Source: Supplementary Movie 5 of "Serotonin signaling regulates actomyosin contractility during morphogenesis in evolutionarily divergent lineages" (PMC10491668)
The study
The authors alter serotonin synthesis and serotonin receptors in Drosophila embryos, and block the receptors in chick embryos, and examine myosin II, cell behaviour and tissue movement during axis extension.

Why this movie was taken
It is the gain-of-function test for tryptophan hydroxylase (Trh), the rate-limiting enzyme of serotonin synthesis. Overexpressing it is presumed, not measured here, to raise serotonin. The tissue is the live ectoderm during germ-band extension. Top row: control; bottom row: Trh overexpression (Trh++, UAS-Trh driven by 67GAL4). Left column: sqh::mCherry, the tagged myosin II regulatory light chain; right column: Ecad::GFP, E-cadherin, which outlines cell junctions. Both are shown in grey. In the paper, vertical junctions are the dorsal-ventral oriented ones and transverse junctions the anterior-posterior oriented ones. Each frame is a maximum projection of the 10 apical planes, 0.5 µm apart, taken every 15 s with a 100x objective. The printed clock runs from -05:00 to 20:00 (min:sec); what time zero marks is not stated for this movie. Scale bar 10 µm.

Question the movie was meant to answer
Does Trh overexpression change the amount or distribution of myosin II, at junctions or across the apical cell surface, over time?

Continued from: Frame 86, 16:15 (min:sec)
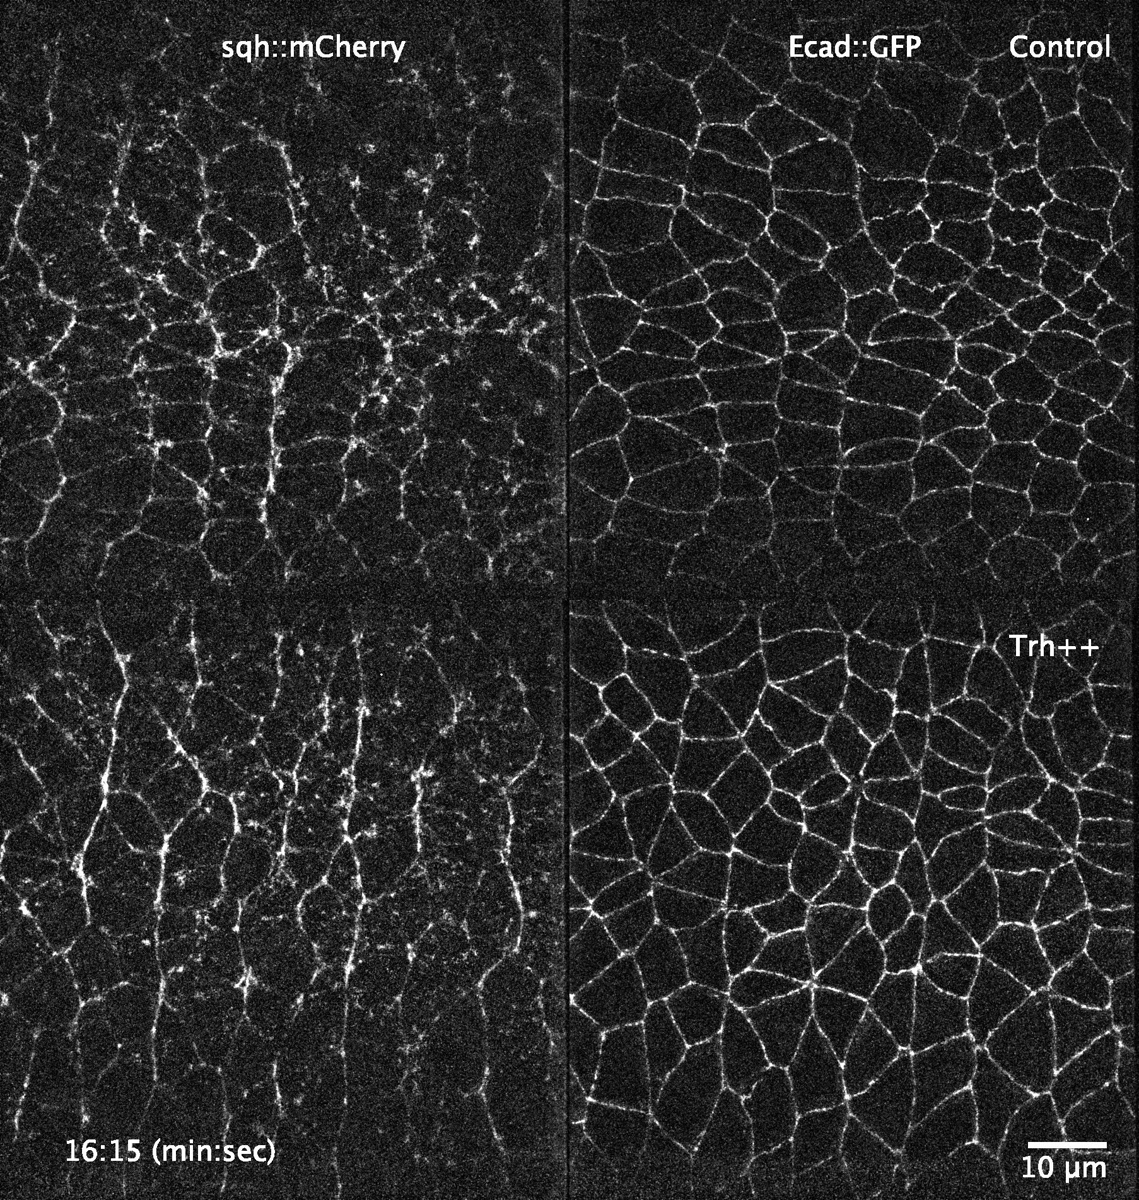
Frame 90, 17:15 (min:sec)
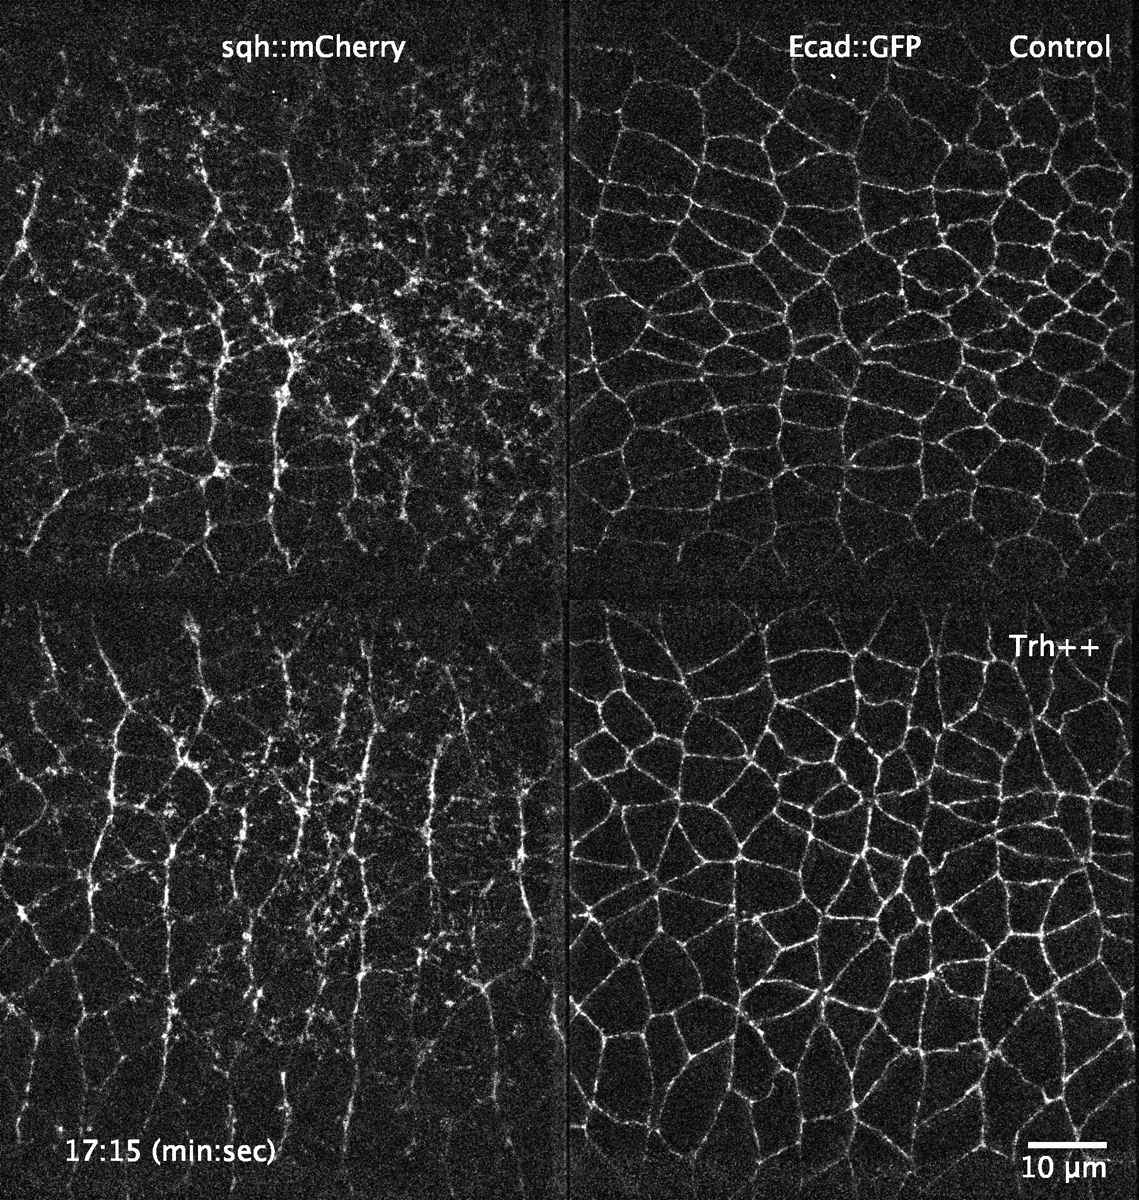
Control cells are reloading their weaker cable with myosin II, and the two cables now run side by side. The inner line, which had faded, becomes nearly continuous by 17:00, with a bright focus low on it that lasts to 17:15. That focus sits where four cells meet after a short junction has closed, so it marks a neighbour exchange in progress. On the stronger cable, medial sqh::mCherry gathers beside its upper end at 16:30 and condenses by 16:45. It then weakens as a bright swelling forms farther down the cable; myosin flow into the junction or separate recruitment could explain this. Away from the cables, medial myosin recovers from its lull and spreads as fine specks over many cells by 17:15, doubling its bright area.

In Trh++, medial specks build around the central cables by 16:45 and remain dense at 17:15. They overlie a small cell whose apical area drops by about a fifth, as expected of a pulsed constriction. Another focus brightens where junctions meet on a neighbouring line. Most cables persist and one becomes more continuous, so strong junctional order coexists with medial activity as extensive as the control's.

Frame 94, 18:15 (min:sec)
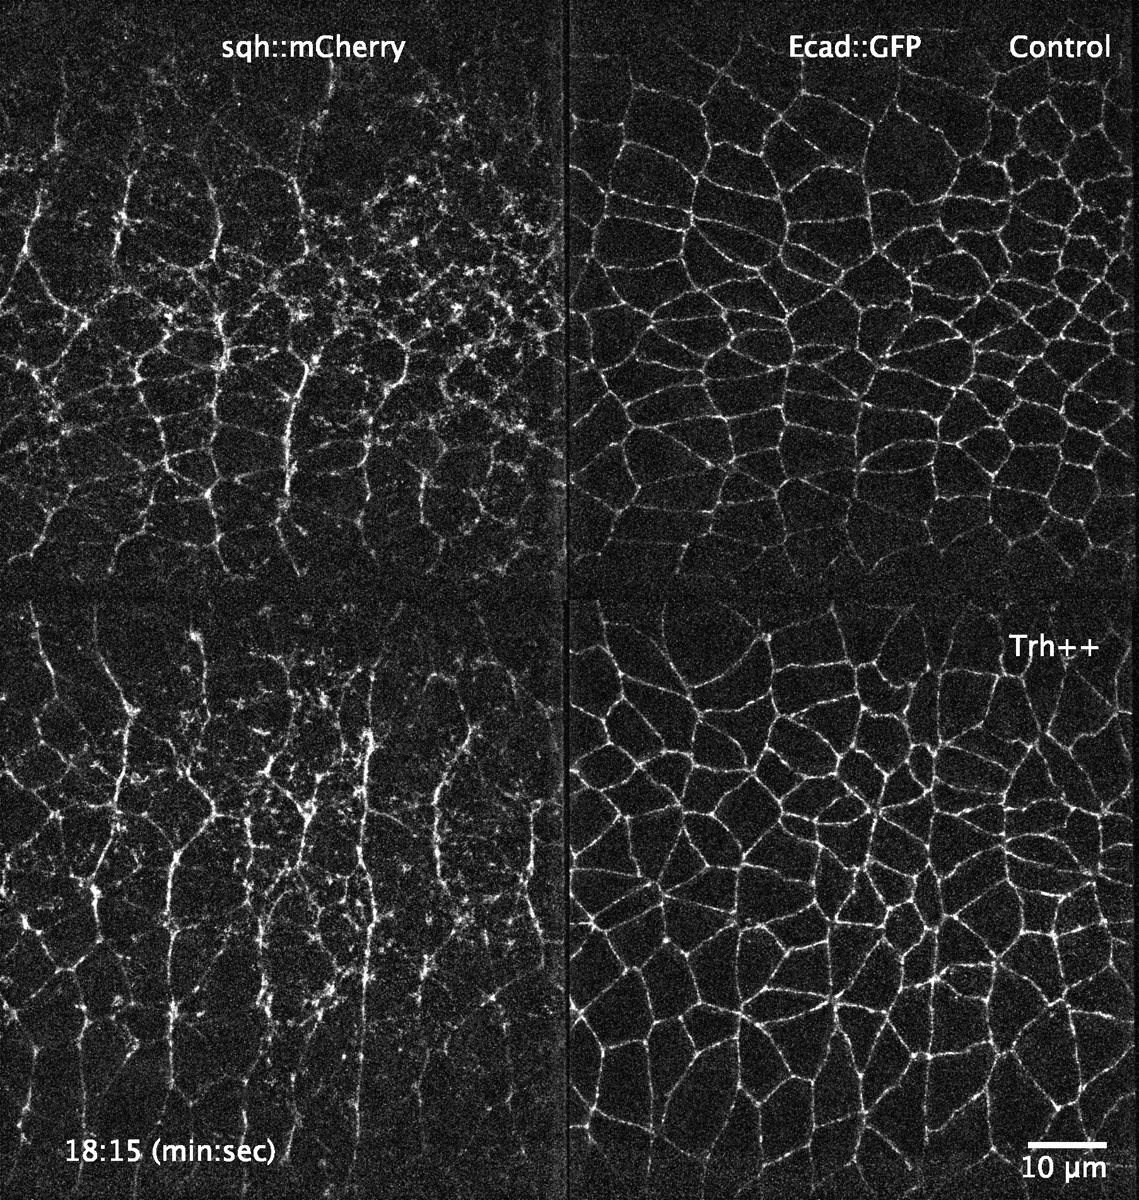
Control cells are spreading junctional myosin II over more cell columns while their strongest concentrations ease. The sqh::mCherry focus low on the inner cable shrinks by 17:45 as the two cells above and below that point begin to meet and the old neighbours draw apart, so myosin leaves as the exchange resolves. The swelling on the stronger cable smooths out, consistent with local disassembly or redistribution. Vertical runs on either side of this pair become more continuous by 18:15, giving several roughly parallel but uneven lines. Over cells away from the cables, the fine medial specks regroup into a coarser meshwork.

In Trh++, the focus where junctions met fades after 17:30. Medial specks spread across the rounder half, while one central cable becomes brighter and more continuous. The small cell that constricted under the medial pulse is smallest near 17:30 and partly re-expands by 18:15, so its constriction was transient.

The control gains lines without becoming more aligned as a whole: medial, oblique and transverse myosin still make up much of its pattern. A normal pattern amplified by Trh, or a stage difference, both remain plausible.

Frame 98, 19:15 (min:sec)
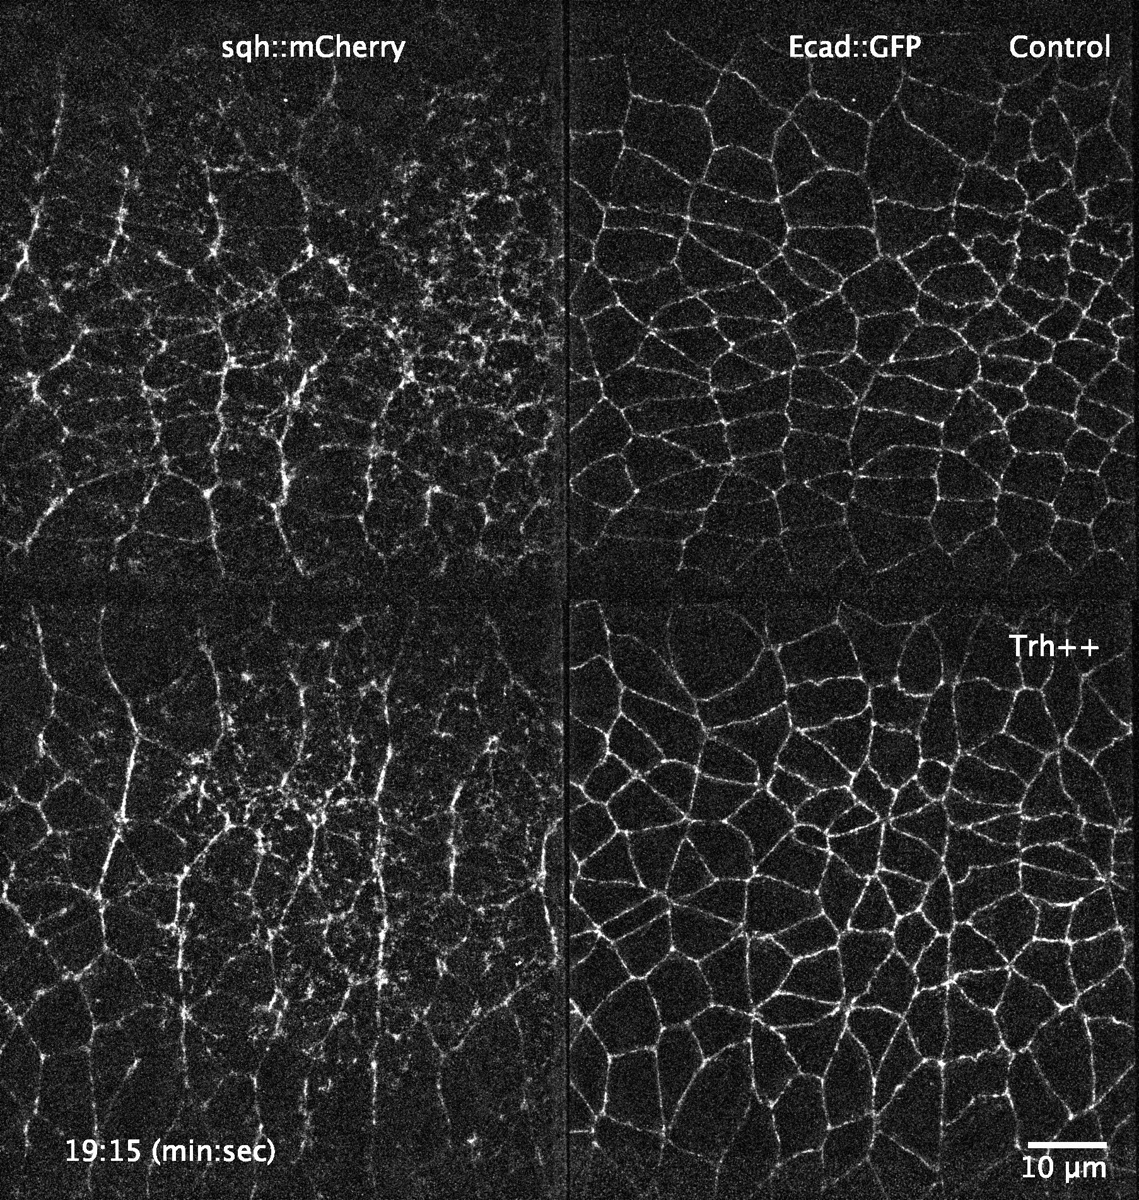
Trh++ cells are loosening junctional myosin II where a medial pulse builds, while cables elsewhere hold or strengthen. In the rounder half, the oblique junction leading into one cable's upper bend carries a strong sqh::mCherry line through 18:45. By 19:15 that line has largely dimmed beside a new medial cluster, and neighbouring junctions break into specks. Myosin may be passing between pools, or separate local loss and recruitment may coincide. A nearby cable outside this patch becomes straighter and more continuous by 18:45 and stays so, and the long central cable persists, though beaded. Cable stability is therefore local, not uniform across the tissue.

In the control, medial clusters near the strongest cable's upper end peak around 18:30–18:45, then disperse. That cable becomes more beaded and the line above it fades, while an oblique junction beside it gains myosin. Low on the inner cable, the exchange marked earlier by a focus has resolved, the cells above and below now sharing a transverse contact.

The Trh++ rosette stays closed. The Trh++ sheet now slides faster than the control, but sliding is not extension: by the speed difference across each field, the control lengthens at about 2.5% per minute and Trh++ at about 1.5%.

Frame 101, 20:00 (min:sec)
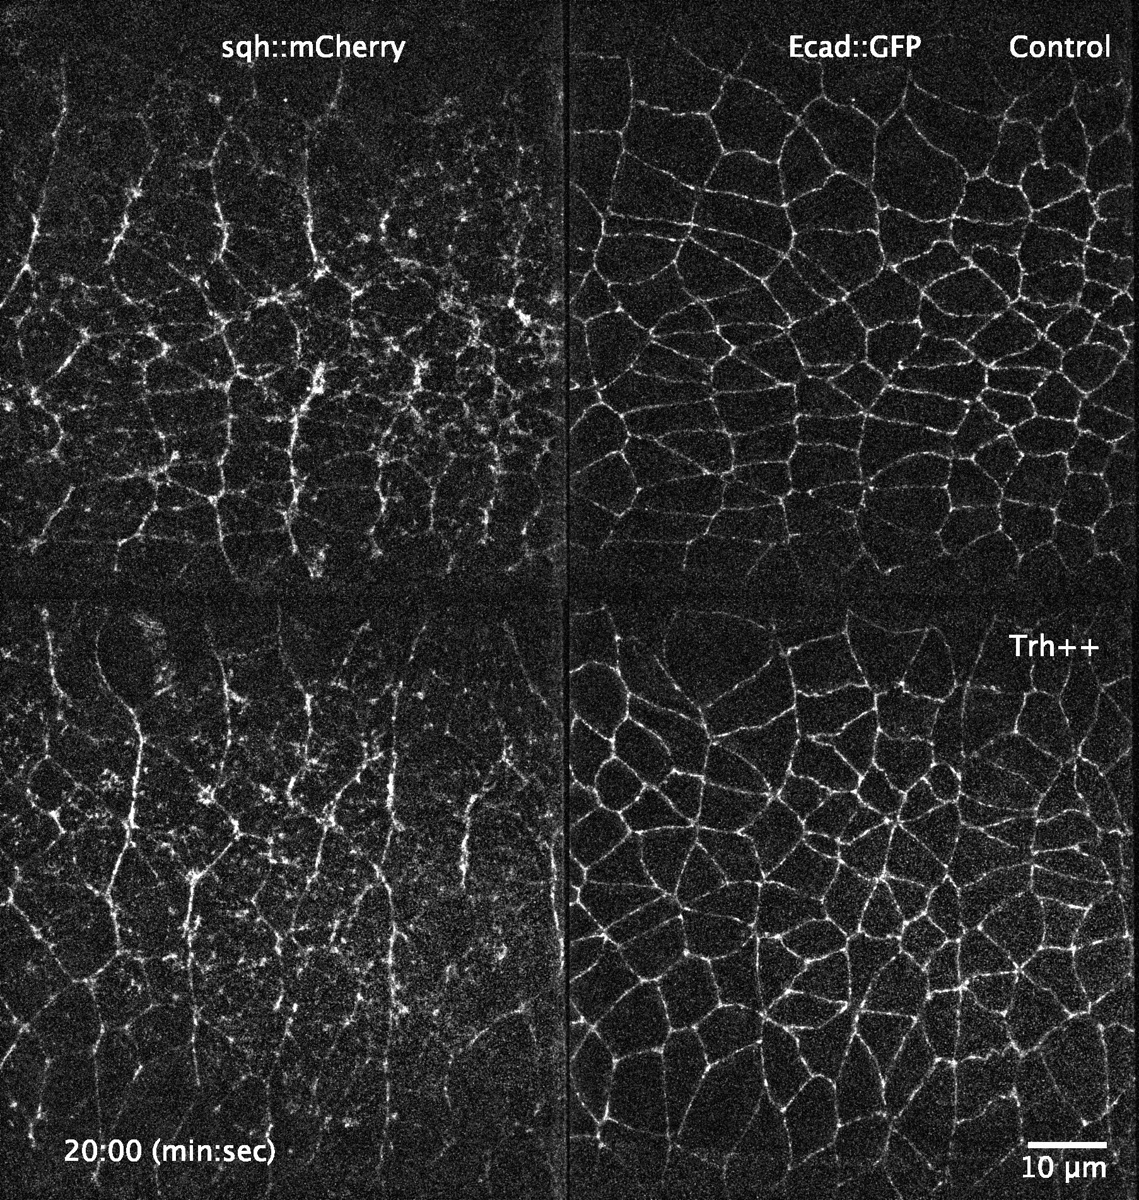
Both tissues end the movie by tightening medial myosin II, and the control reloads its vertical junctions. In the control, the line above the strongest cable, faint at 19:15, regains sqh::mCherry by 19:45 and is continuous by 20:00, so that loss was temporary. Nearby vertical runs also strengthen, and medial clusters thin over many cells, leaving a compact focus farther away. The small cell between the cables is now a sliver of about 8 µm², its surface nearly closed over by its neighbours.

In Trh++, the broad medial patch around the cables shrinks into smaller foci by 20:00, as expected of a contracting network, though disassembly elsewhere could contribute. The main cables persist, but the central one thins in its upper part. A diffuse haze over part of this embryo makes faint specks there unreliable.

Across the movie, both embryos exchanged neighbours and extended, the control more. Trh++ kept more aligned vertical myosin lines, but from about 07:00 its vertical junctions were no richer in myosin than the control's, and its medial pool rose from half the control's to about equal. One embryo each cannot separate a Trh effect from stage or position.

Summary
Germ-band cells shape their sheet by loading myosin II, activated through Rho1–Rok, into a pulsing medial-apical network and a longer-lived junctional pool. At -05:00 control cells are compact with weakly polarized myosin; Trh++ cells are stretched dorsal-ventrally and already carry vertical myosin lines. Both sheets are already converging and extending, with local lengthening of about 2–5% per minute in the control, slowing after 12:30, and about 1–4% in Trh++. Vertical junctions begin closing around 00:00, and new transverse junctions open from about 03:00 in Trh++ and 04:45 in the control; roughly 15 tracked exchanges complete in each embryo. Control cells also elongate along the anterior-posterior axis (same cells 1.0 to 1.6 from 01:30 to 10:00), whereas Trh++ cells mainly lose their initial stretch. Trh++ builds parallel cables by 07:00; the control keeps one strong cable, adds a second at 09:00 and several uneven ones by 18:15. Medial clusters turn over within about a minute, while cables last for minutes through segment-by-segment loss and reloading.

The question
Partly. Distribution differs: myosin is more aligned in vertical lines in Trh++ throughout, most clearly from -05:00 to 07:00. Per junction, however, vertical junctions carry similar myosin in both embryos, and the vertical-to-transverse ratio is similar by 07:00 (about 1.8); later it stays only slightly higher in Trh++. Longer vertical junctions and less medial myosin therefore explain much of the cable order. Medial myosin covers about half the control's area until 11:30, and about equals it from 15:15. Display intensity is not calibrated. A second Trh++ embryo (Movie 7), less stretched at the start, also forms aligned lines with more total myosin than its control, which favours a real effect. Yet 5HT2A-null embryos (Movies 2 and 7) show equally aligned, dimmer myosin, so alignment alone is not a Trh signature. Stage-matched, quantified embryos with serotonin measured are needed.

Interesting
First, a small control cell between two cables is ringed by myosin at 12:45–14:00 and shrinks from about 24 to 8 µm² by the end, while the larger cell above it keeps its area. The ring may squeeze it out of the surface, or neighbours may close over it. I am confident in the shrinkage, not the fate. Full-depth imaging, and laser cuts of the ring, would test it.

Second, exchanges and rosettes behave differently. Single vertical contacts close and reopen within a few minutes in both embryos, sometimes with a myosin focus at closure that fades as the new junction opens (Trh++ 06:15–08:15; control 17:15–18:30), but a many-cell rosette in each stays closed. Resolution, not shrinkage, may limit extension there. The pattern is clear in a few cases; tracking more rosettes with myosin would test it.

Third, transverse junctions recruit myosin but lose it quickly (Trh++, 14:45–15:15), while vertical cables endure. Polarity may depend on myosin lifetime as well as recruitment. I am moderately confident in the pattern. FRAP of sqh by junction orientation, with Rok or phosphatase perturbation, would test it.

